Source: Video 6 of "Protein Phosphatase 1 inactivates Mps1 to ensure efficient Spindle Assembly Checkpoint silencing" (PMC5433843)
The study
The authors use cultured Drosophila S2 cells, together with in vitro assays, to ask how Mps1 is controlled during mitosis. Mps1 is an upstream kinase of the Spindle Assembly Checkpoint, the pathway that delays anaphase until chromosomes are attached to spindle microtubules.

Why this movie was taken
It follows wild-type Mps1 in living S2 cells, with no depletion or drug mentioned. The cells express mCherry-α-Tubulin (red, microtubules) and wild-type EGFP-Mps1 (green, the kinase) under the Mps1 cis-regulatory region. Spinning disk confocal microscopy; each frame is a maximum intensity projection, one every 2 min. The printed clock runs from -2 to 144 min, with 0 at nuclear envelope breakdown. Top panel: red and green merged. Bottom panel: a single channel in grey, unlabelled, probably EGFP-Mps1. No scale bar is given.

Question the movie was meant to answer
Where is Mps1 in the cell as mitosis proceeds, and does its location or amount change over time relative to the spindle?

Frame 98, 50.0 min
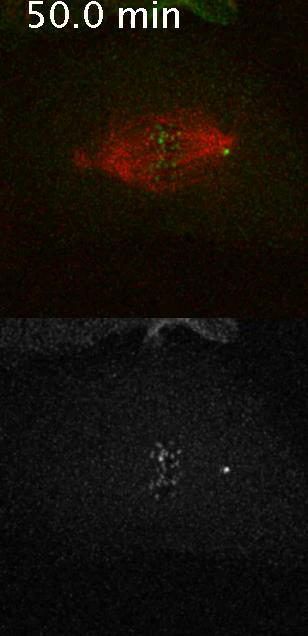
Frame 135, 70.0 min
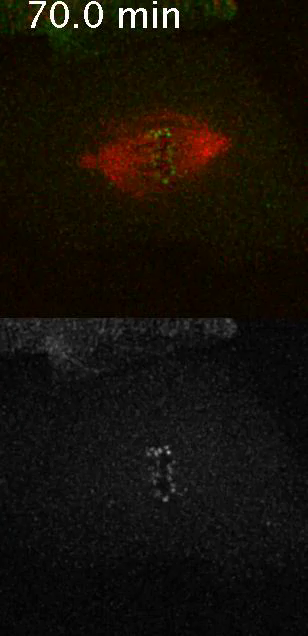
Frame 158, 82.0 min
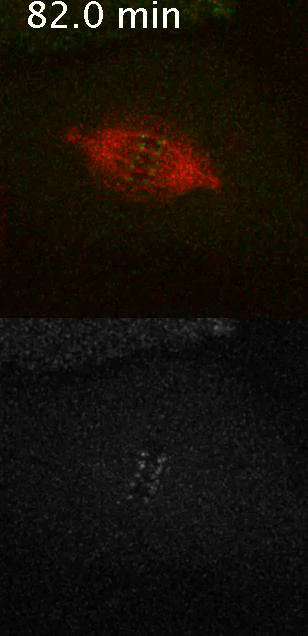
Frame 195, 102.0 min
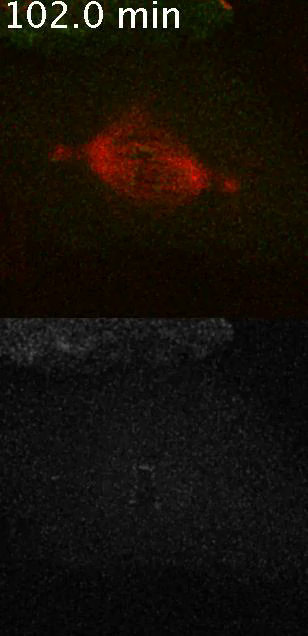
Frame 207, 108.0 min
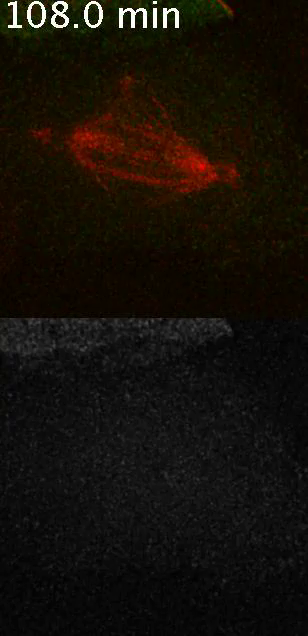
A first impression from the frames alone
The last polar chromosome disappears as the centrosome at that pole begins to separate from the spindle. Seen: the late Mps1-bright stragglers gather beside the pole whose centrosome is still integrated, and one stays there until 74 min. At 70-72 min that pole has no separate centrosome. By 76 min, when the straggler is gone, it tapers to a tip. By 84 min a distinct centrosome lies off the spindle body and it moves farther out by 98 min. The other pole followed a similar order earlier: its centrosome was apart by 18 min, and the pair near it was recovered by about 30 min. Inference: an integrated centrosome, through dense astral microtubules or dynein, may trap mono-oriented chromosomes, and uncoupling may free them for congression. The reverse is also possible, with the chromosome or its fibres helping to hold the centrosome in place. The notes describe both events but do not connect them. One cell, two poles, and a spindle rotation at the same time make coincidence possible.

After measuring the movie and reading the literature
Stray chromosome release not tied to centrosome separation
In one dividing fly cell the last stray chromosome left a spindle pole just as that pole became more pointed, but across four poles with a stray chromosome in three cells the centrosome came loose before release in some and after it in others, so this movie gives no good evidence that one causes the other.

A chromosome held beside one spindle pole must reach the equator before the cell divides. The first reader suggested that release happens when that pole's centrosome comes loose. The decisive tests (centriole marker, 3D position, perturbed coupling) cannot be run on these movies, so only timing can be judged.

Timing is mixed. Four poles in three cells held a lasting straggler. At two the centrosome stood apart before release; at two it was clearly apart only afterwards.

Right pole, Video 6. A bright Mps1 pair stays to 68 min, is undetectable at 70 and 72, returns at 74 and is gone from 76. Its arrival at the plate was not seen, and plate signal fell at 76. Between 74 and 76 min this tip lengthens from 8 to 31 pixels, the largest step measured, while the left pole is unchanged. That favours a local link. However, the spindle turns about 13 degrees then, and the tip shortens again at 80 min. A clearly separate centrosome appears only at 84-86 min, and the neck is steady from 92. The left centrosome moves out in the same period (rho 0.78; splits 88-92 min). The right tip had also protruded at 16-18 and 22-24 min beside a polar pair.

Left pole, Video 6. The centrosome was apart by 16-20 min, yet a pair stayed on its fibres until 26 before reaching the plate at 30. The gap later partly closed with no chromosome waiting.

Right pole, Video 1. The polar pair is last seen at 16 min and the centrosome stands apart from about 19-22, but it was already partly distinct at 13-14 (neck 0.77-0.78). The other pole did not extend late. So late outward movement of both centrosomes is seen in one of two cells measured and is not a general rule.

Lower pole, Video 14. By eye the centrosome stands off while chromosomes are out on fibres, then comes close as they return. Videos 2, 7 and 8 do not test the idea.

The paper's one figure of this cell shows stragglers and displaced centrosomes without connecting them. The nearest printed result is that centrosomes delay polar chromosomes in human cells lacking CENP-E activity; Asp loss detaches S2 centrosomes.

I conclude that uncoupling as the trigger is not supported. Release and separation most likely have no fixed order. The reverse idea, that losing the chromosome lets the pole sharpen, survives only weakly.

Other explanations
1. UNCOUPLING FREES THE CHROMOSOME (the reader's main idea), about 10%. For: at the left pole of Video 6 separation came 8-12 min before the pair left its fibres; Video 14 has separation before recovery; in Video 1 the centrosome was partly distinct at 13-14 min (neck 0.77-0.78), before the loss at 17. Against: at the right pole of Video 6 the pair was gone by 76 and a clear neck came at 84-86; the right tip protruded at 16-24 min and a polar pair stayed; the left pair stayed on fibres of the separate centrosome for about 10 min.

2. THE CHROMOSOME OR ITS FIBRES HOLD THE CENTROSOME IN (the reverse idea), about 15%. For: order and one-pole sharpening at the right of Video 6; in Video 1 only the straggler's pole stays extended afterwards. Against: left pole of Video 6 separated with a pair attached and partly closed with none; right tip protruded at 16-24 min with a pair present; Video 14.

3. GENERAL LATE-METAPHASE REMODELLING moves both centrosomes out, about 13%. For: Video 6. Against: only 1 of 2 measured cells.

4. TILT OR PROJECTION MAKES THE 74 TO 76 STEP, about 12%. For: 13-degree turn, return to 17 px at 80 min, and a straggler that vanishes for two frames. Against: the late neck (92-106 min) persists, so tilt does not explain that.

Repeated frames are excluded; bleaching would not lengthen one tip only.

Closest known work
NEAREST: PMC12540731 (opened): in human cells centrosomes, through Aurora A, inhibit congression of polar chromosomes when CENP-E is inactive, and removing centrioles relieves it. Same: centrosome proximity delays release. Differs: human cells, centriole depletion, CENP-E absent; no spontaneous uncoupling in the passages read. Left as new: only an uncontrolled timing comparison at 4 poles in fly cells, with mixed order.

PMC4579388 (opened): polar chromosomes linger preferentially at the old centrosome. Differs: human cells; cause is kinetochore-microtubule stability.

PMC10047693 (opened): reviews centrosome detachment in Asp-depleted Drosophila cells including S2, and Mud/dynein coupling. Differs: caused by depletion; no timing against straggler release in the passages read.

PMC9101661 (opened): reviews delayed polar chromosomes behind poles. Differs: no centrosome uncoupling in the passages read.

PMC3080273 (opened): S2 spindles; no match for "detach" or "centrosomes".

PMC2171186 was tried from memory and was not available, so older S2 pole-focusing papers are unchecked.

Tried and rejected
A first tip-gap measure counted the centrosome as body and missed the obvious left gap, so it was discarded. The replacement finds the left gap seen by eye (neck about 0.4 at 20-48 min) but is unreliable before about 20 min (left values jump between 2 and 41 px at 14-18 min). Plate spot counts and summed green could not show arrival of the pair, and the sum fell at 76 min. In Video 1 the left pole touches the analysis edge (80 px) until 16 min, and single values at the right are noisy (neck 1.00 at 21 min would be expected to be low; measured 0.75 at 21, 0.63 at 22, 1.00 at 23). Video 14 was judged by eye because its display is saturated. A 3D test, centriole position and perturbation of coupling could not be run on these projections.

